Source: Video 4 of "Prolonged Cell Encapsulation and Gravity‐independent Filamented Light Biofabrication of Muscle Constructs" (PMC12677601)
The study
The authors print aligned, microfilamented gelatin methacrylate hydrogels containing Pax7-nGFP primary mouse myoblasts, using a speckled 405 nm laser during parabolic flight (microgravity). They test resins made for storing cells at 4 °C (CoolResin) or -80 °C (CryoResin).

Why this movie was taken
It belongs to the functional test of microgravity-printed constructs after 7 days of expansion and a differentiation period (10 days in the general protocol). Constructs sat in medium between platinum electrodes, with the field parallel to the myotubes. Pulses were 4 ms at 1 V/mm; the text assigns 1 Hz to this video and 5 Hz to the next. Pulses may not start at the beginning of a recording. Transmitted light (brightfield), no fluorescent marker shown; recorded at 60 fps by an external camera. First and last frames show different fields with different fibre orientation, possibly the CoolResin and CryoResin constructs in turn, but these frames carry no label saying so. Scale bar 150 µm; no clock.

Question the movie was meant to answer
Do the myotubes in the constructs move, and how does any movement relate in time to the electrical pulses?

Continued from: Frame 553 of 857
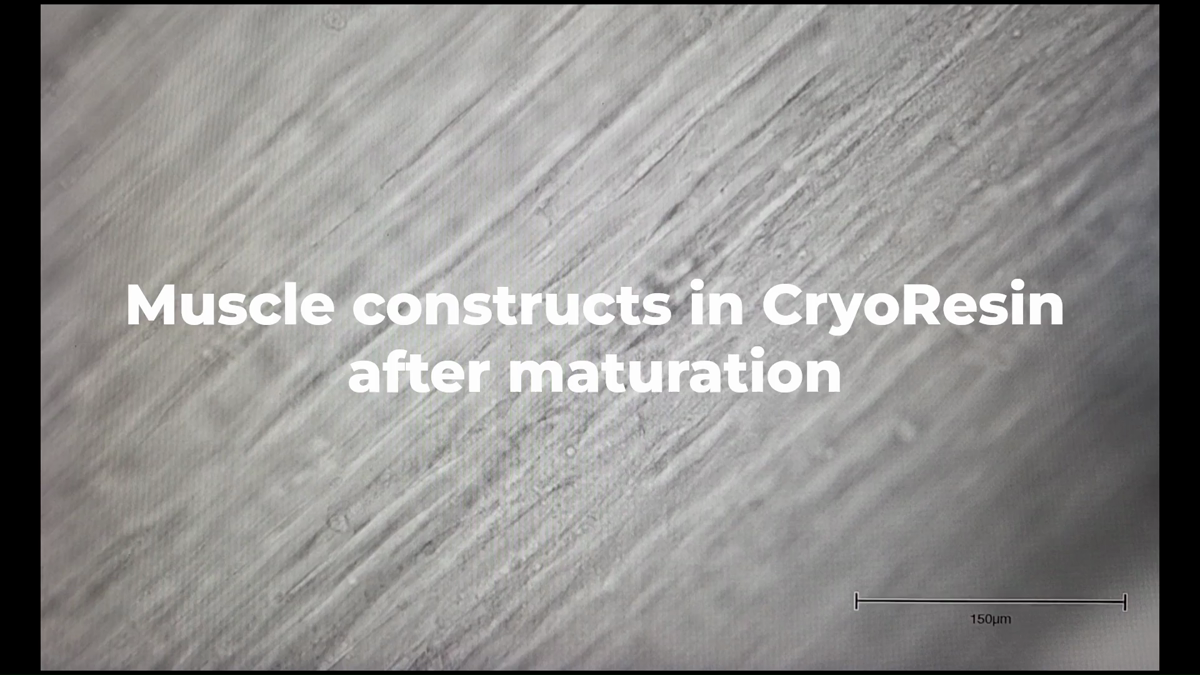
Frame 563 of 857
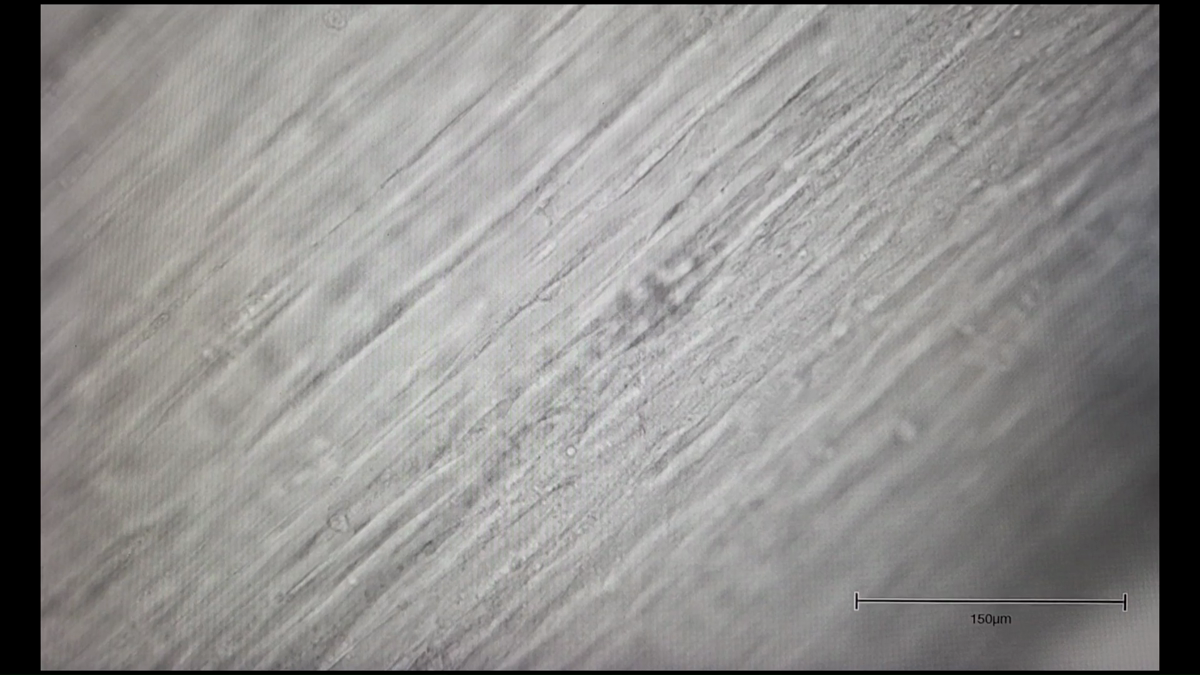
The CryoResin tissue stays at rest over this roughly 0.33 s. The round bodies beside and within the bundle, and the long edges of the elongated cells, hold position to within about 0.5 µm, so no twitch is visible. Pulses at 1 Hz would leave most windows this short empty, so the stillness does not show that the myotubes are unresponsive.

The tissue exposed as the title clears includes a mottled, slightly defocused cluster about 70 µm long, drawn out along the fibre axis, with a smaller granular patch on the neighbouring strands. These may be unfused or dying cells resting on the bundle, or a thickened part of a myotube above the focal plane. My earlier count of only a few rounded bodies was therefore incomplete.

The title vanishes here without any tissue shift.

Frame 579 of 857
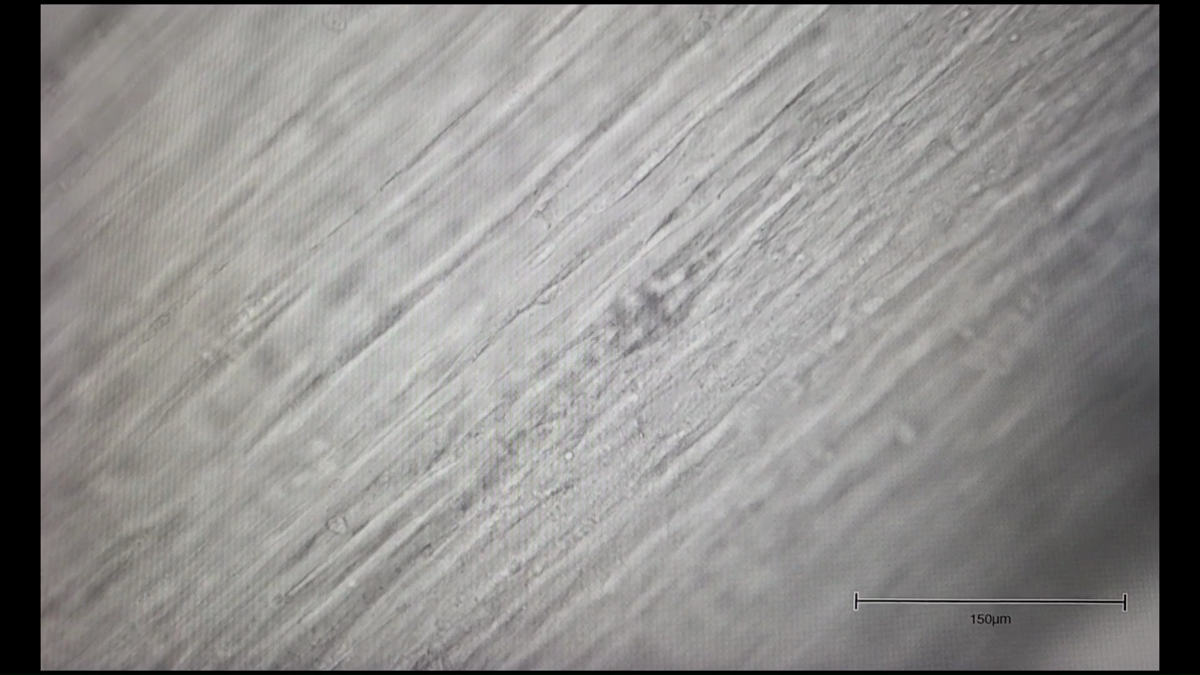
The CryoResin tissue now contracts, the first twitch seen in this recording. The bundle stays at rest for about 0.4 s. The mottled cluster and adjoining strands then lurch along the fibre axis within about 0.07 s, the cluster by about 6 µm, and are still held near that peak in the current frame. This abrupt onset fits calcium released throughout myotubes engaging crossbridges almost together, rather than migration or slow gel creep.

Strands and round bodies on both flanks move no more than about 1–2 µm, so a stage shift is unlikely. Within the bundle, tissue ahead of the cluster in its direction of travel moves less with distance, falling from about 4 µm close by to 1 µm some 200 µm away. That stretch of the bundle is therefore compressed by roughly 2%, as active shortening there would do, while the tissue behind the cluster is stretched. The cluster may lie on different strands or at a different depth, so this does not identify a single active myotube; the cluster is probably carried as cargo. It also loses a little fine detail at the peak, which may reflect a shift in depth or motion blur.

Working contractile machinery is therefore likely in this construct, but one onset without a pulse marker cannot establish pacing, and relaxation has barely begun.

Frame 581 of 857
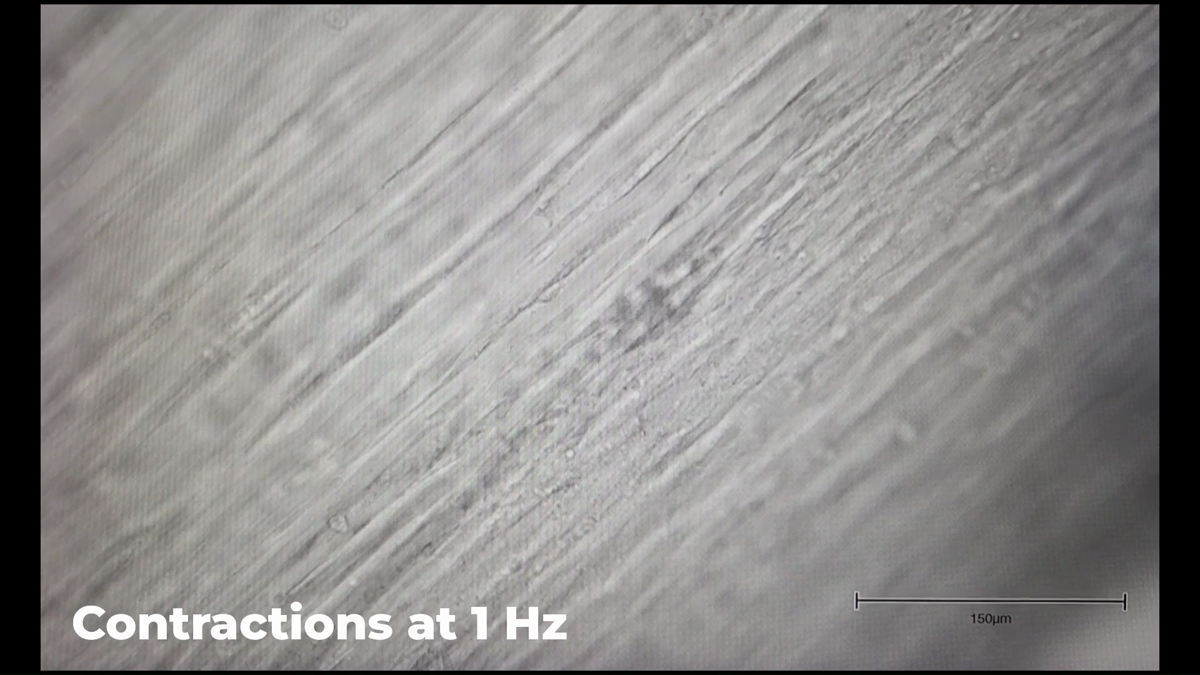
The CryoResin muscle is relaxing fast, and most of the twitch is already undone. Over about 0.07 s, the mottled cluster moves back about 3.7 µm along the fibre axis, leaving roughly 2 µm of its 6 µm displacement. Strands further along the bundle return by about 1 µm and the flank bodies by less, so the recoil again centres on the cluster's strands and mirrors the pull.

This reversal fits calcium being pumped back into the sarcoplasmic reticulum, crossbridges detaching, and stretched gel drawing the tissue out. The tissue held near its peak for about 0.07 s before this fall, so force seems to have lasted briefly before crossbridges let go.

The recoil runs at about 55 µm/s, much as fast as a soft gel loaded by a brief twitch might release it. The caption appears within this same step, but it need not mark a cut, because the fall is a plausible continuation of the decline already begun. It names contractions at 1 Hz without showing the moment of a pulse, so the twitch's delay to its stimulus cannot be read.

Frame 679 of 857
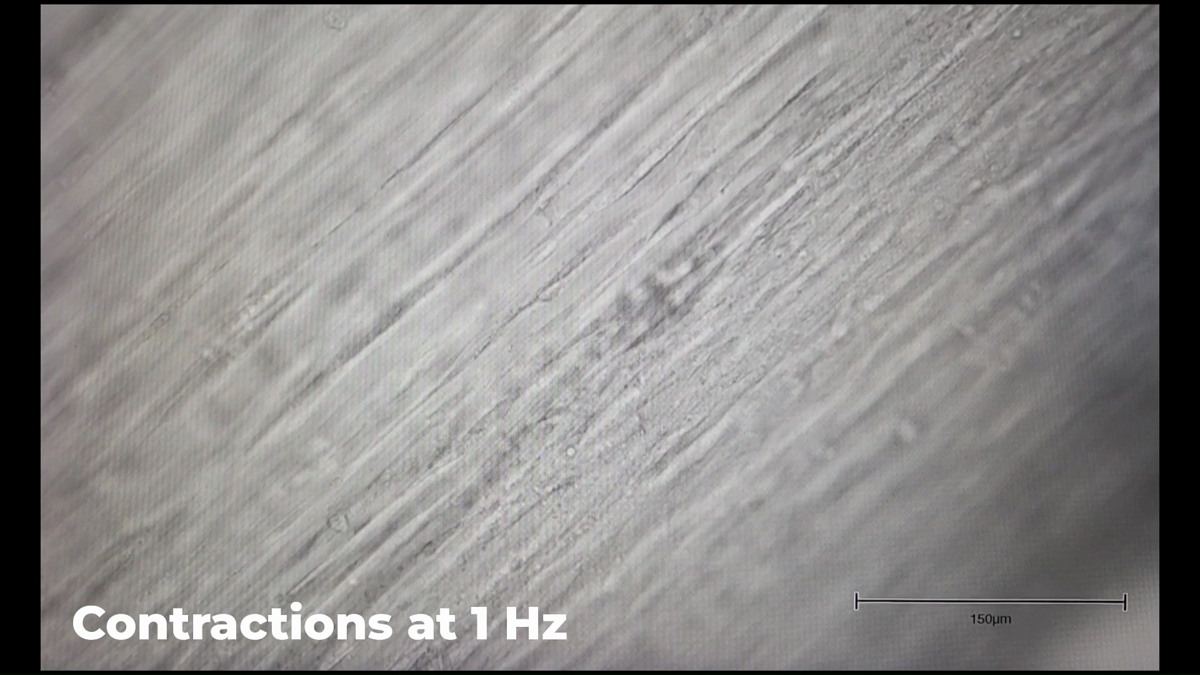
The CryoResin muscle completes its first relaxation and then twitches three more times, once a second. The last 2 µm of recoil is gone within about 0.2 s, at the position held before the twitch. New twitches then begin about 0.8, 1.8 and 2.8 s into the interval, spaced 1.0 s apart and in step with the first. Each carries the mottled cluster about 6 µm along the fibre axis, while strands further along the bundle move about 2–3 µm and flank bodies 1–2 µm. In the current frame, about 0.4 s after the latest onset, the tissue is at rest.

The twitches are nearly identical: an abrupt start within 0.07 s, a brief hold, and a return mostly complete 0.3 s after onset. Such uniformity suggests that the same myotubes are excited each time and that their calcium stores refill fully within a second. Return to the same position argues against contracture or tissue pulling loose from the gel.

Four equal intervals at the captioned rate make pacing by the stimulator the likeliest explanation. A regular spontaneous rhythm is not strictly excluded, because no pulse marker is shown and the delay from pulse to twitch is unknown.

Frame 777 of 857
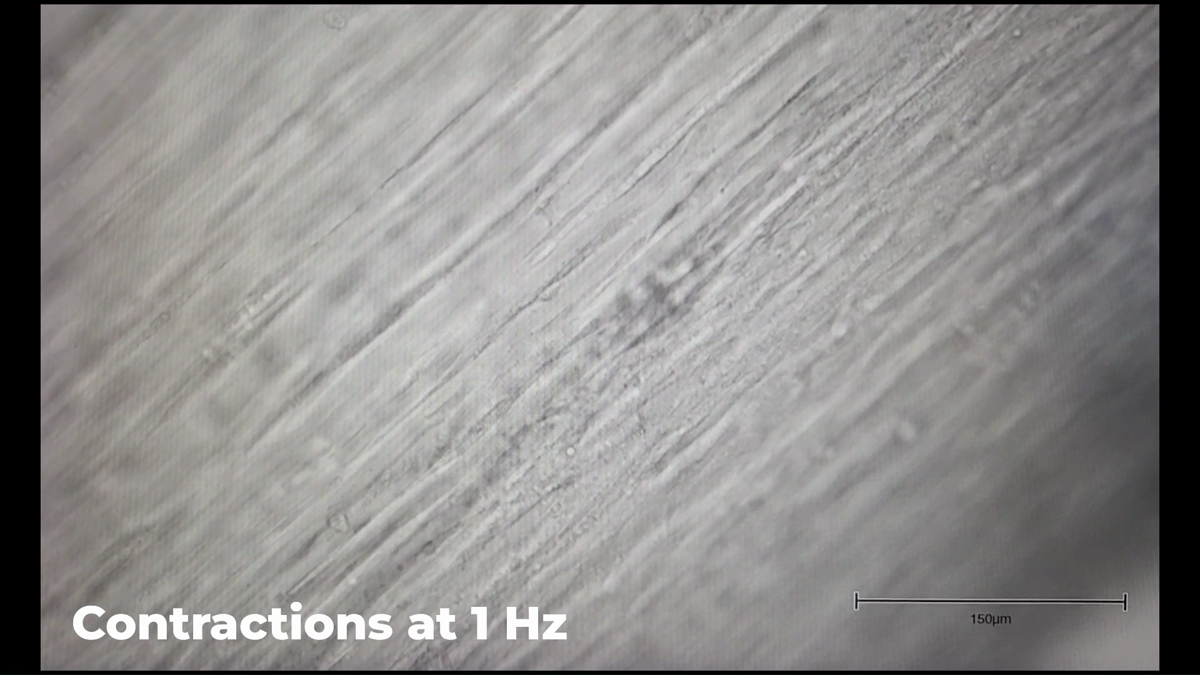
The CryoResin muscle twitches three more times on an unchanged beat. Onsets come about 0.6, 1.6 and 2.6 s into the interval, again 1.0 s apart, so every second since the first twitch has brought one response. Each moves the mottled cluster about 6 µm along the fibre axis and lets it return within about 0.3 s; the current frame shows rest, about 0.7 s after the last onset. Small bodies in the bundle and strands on the flanks move only 1–2 µm, so the pull is again concentrated on the cluster's strands.

Amplitude stays within a few per cent from twitch to twitch, without the build-up or decline that incomplete calcium clearance or fatigue might cause. The muscle spends most of each second relaxed, so the sarcoplasmic reticulum has ample time to refill and the gel to restore length.

Small irregular shifts of about 1 µm also appear between twitches. They affect flanks and bundle alike, so they are probably disturbance of the preparation or filming rather than weak contractions. The even spacing continues to favour evoked, probably one-for-one responses, although the pulses are not shown.

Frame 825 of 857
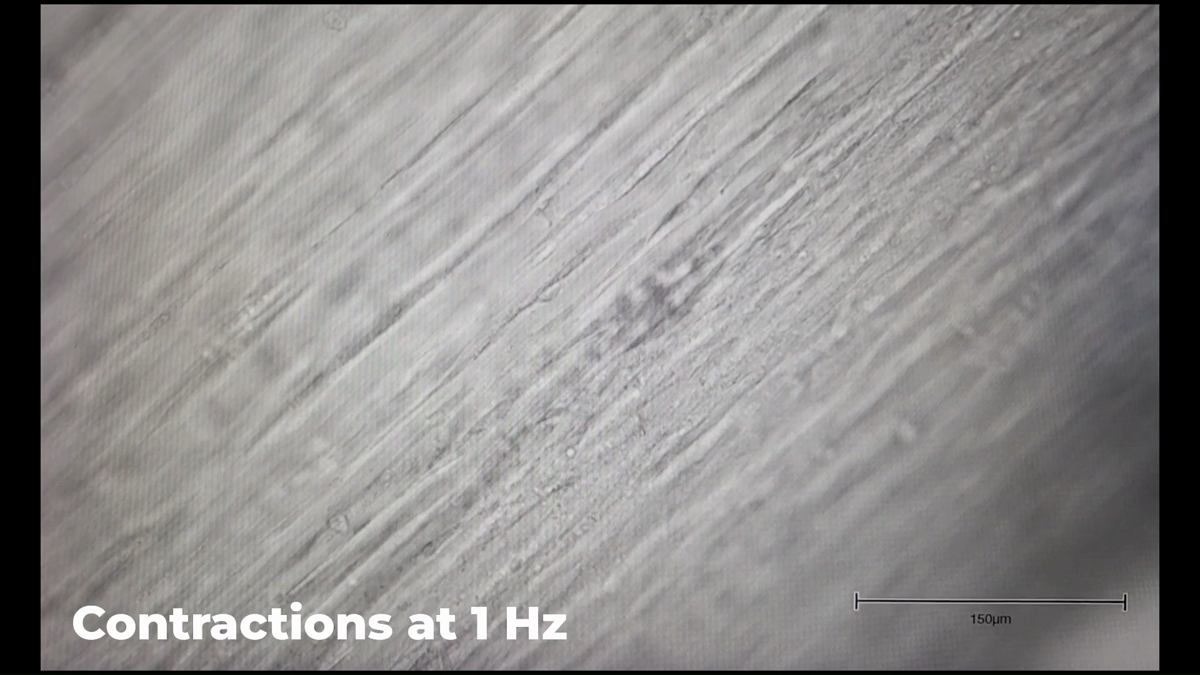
The CryoResin muscle twitches twice more, still exactly on the beat. The onsets fall about 0.3 and 1.3 s into this interval, 1.0 s apart and 1.0 s after the previous twitch. The mottled cluster moves about 6–6.5 µm along the fibre axis each time, while flank bodies move 1–2 µm. The current frame catches the end of the second relaxation, about 0.3 s after onset, with less than 1 µm still to recover.

Nine twitches have now followed in an unbroken series of equal intervals, so no response has been skipped. The pulses are therefore probably well above the threshold of the responding myotubes, and each finds a membrane and calcium store that have recovered from the last. The steady amplitude suggests that much the same myotubes take part throughout.

This regularity is what 1 Hz pacing predicts. The series does not show latency or prove that each twitch answers one pulse, because no pulse marker is visible; it also does not say what fraction of the cells is contractile, since the strain remains concentrated in one part of the bundle.

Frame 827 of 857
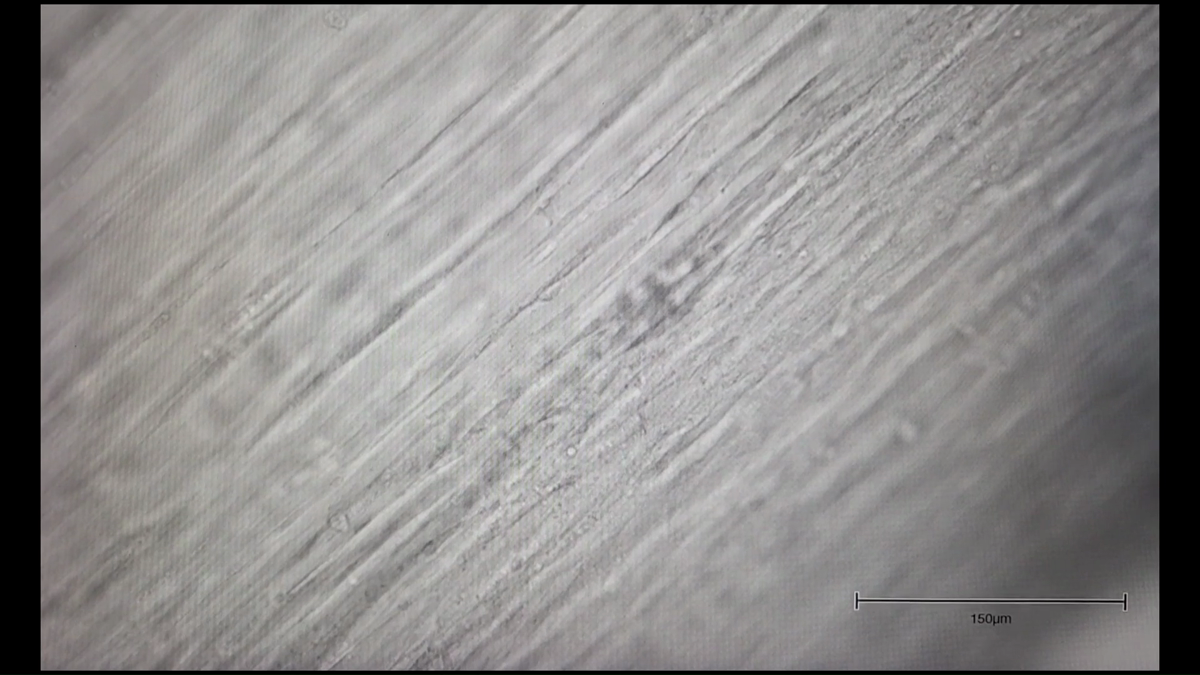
The CryoResin muscle settles fully to its resting length over this 0.07 s. The mottled cluster recovers the last 0.7 µm or so of its latest twitch, and the rounded body beside the bundle and the long strand edges hold position to within about 0.5 µm. Calcium in the myotubes has probably returned to its low resting level, leaving few force-bearing crossbridges, with the gel holding the tissue in place. The window covers only about 7% of a 1 Hz cycle and falls well before the next twitch is due, so its stillness says nothing about pacing.

The caption disappears without any tissue jump. Its removal suggests that the authors place the end of the 1 Hz episode here, after nine twitches, but the last pulse itself is not marked. The strands uncovered beneath the caption follow the same axis and show no separate movement, giving no sign of activity hidden there at this moment.

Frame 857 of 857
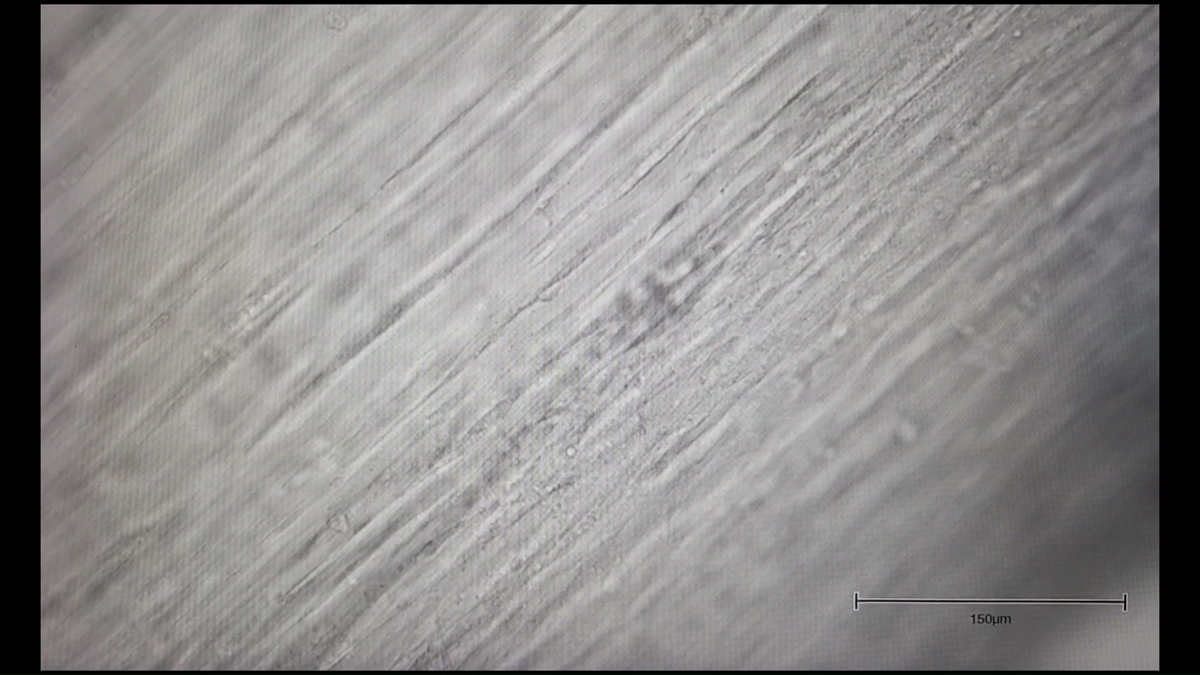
The CryoResin muscle ends the movie at rest: its beat has stopped. Over this 1.0 s the mottled cluster, the bundle strands and the flank bodies hold position to within about 0.5 µm. The next twitch was due about 0.6 s into the interval and does not come.

The preceding twitches show no weakening or slowing, so fatigue, depleted calcium stores or a failing membrane are unlikely reasons for so sudden a stop. Since the caption has just gone, the stimulator was probably switched off. With the 0.7 s of quiet before the first twitch, this gives a short view of the tissue without rhythm, in which no spontaneous contraction appears; only one beat is missing, so the comparison is brief. The tissue keeps its original resting length, with no contracture or detachment after nine twitches.

The movie therefore shows brief, reversible twitches once a second in both constructs, starting and stopping abruptly around the captioned 1 Hz episode. Evoked contraction is strongly favoured. Latency, and the match of each twitch to one recorded pulse, cannot be shown without a pulse marker.

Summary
Fused muscle fibres in an aligned gel should turn depolarisation into calcium release and actomyosin shortening, then relax as calcium is pumped away and the gel recoils. The CoolResin construct is sparse: elongated cells follow the shared axis, with one oblique process crossing it. After 1.7 s of rest its tissue twitches eleven times, 1.0 s apart (frames 129–431), then rests for about 2 s. Granular cells move about 4 µm along the axis, tissue near the process up to 7–9 µm and the upper edge about 2 µm. Each twitch reverses within about 0.3 s. The cells being tracked are probably carried by force-generating myotubes that were not identified.

After a title card, the CryoResin construct appears as a dense, nearly parallel bundle. It rests for 0.7 s, twitches nine times, also 1.0 s apart (frames 576–816), and then stays still to the end. Its mottled cluster moves about 6 µm each time and flanks 1–2 µm. Neither construct shows contracture or detachment. Times take 30 frames per second, which the companion 5 Hz recording supports.

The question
Yes, tissue in both constructs moves in fast, reversible twitches, and their rate matches the captioned 1 Hz: eleven and nine in unbroken series. The beat starts and stops abruptly around the captioned episode, although the first twitch slightly precedes the caption in both and one CoolResin twitch follows it. Quiet before and after serves as a brief unstimulated comparison. In the companion 5 Hz recordings the twitches recur every 6 frames instead of every 30, the fivefold change expected if the pulses drive them. Cultured C2C12 myotubes likewise follow 1 Hz pulses and stop with them [PMC3534077].

Evoked, probably one-for-one contraction is therefore strongly favoured. The pulses themselves are not recorded, so latency and the match of each twitch to a pulse cannot be measured, and no single myotube is seen to shorten clearly.

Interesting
1. CryoResin movement centres on a few strands: tissue ahead of the cluster is compressed by about 2% and tissue behind is stretched. Perhaps only some myotubes are excitable or mature enough to contract. Confidence: high for the uneven strain, low for the cause. Test: calcium imaging with displacement mapping, then sarcomeric actinin staining of the same field.

2. At 1 Hz the tissue returns fully between twitches lasting about 0.3 s. In the companion CryoResin recording at 5 Hz, where pulses come every 0.2 s, its resting position instead shifts by about 3 µm during the train and recovers afterwards. Twitches may partly fuse because calcium is not cleared in time. Confidence: moderate. Test: calcium imaging across 1–10 Hz, with and without slowing calcium reuptake.

3. CoolResin twitches vary in size by about 13%, CryoResin twitches by about 3%. CoolResin myotubes here may lie nearer threshold, so that recruitment varies. Confidence: low, because one field per resin is shown and brief peaks may be missed between sampled moments. Test: raise the field strength with synchronised pulse recording in several fields; variation should shrink if recruitment causes it.

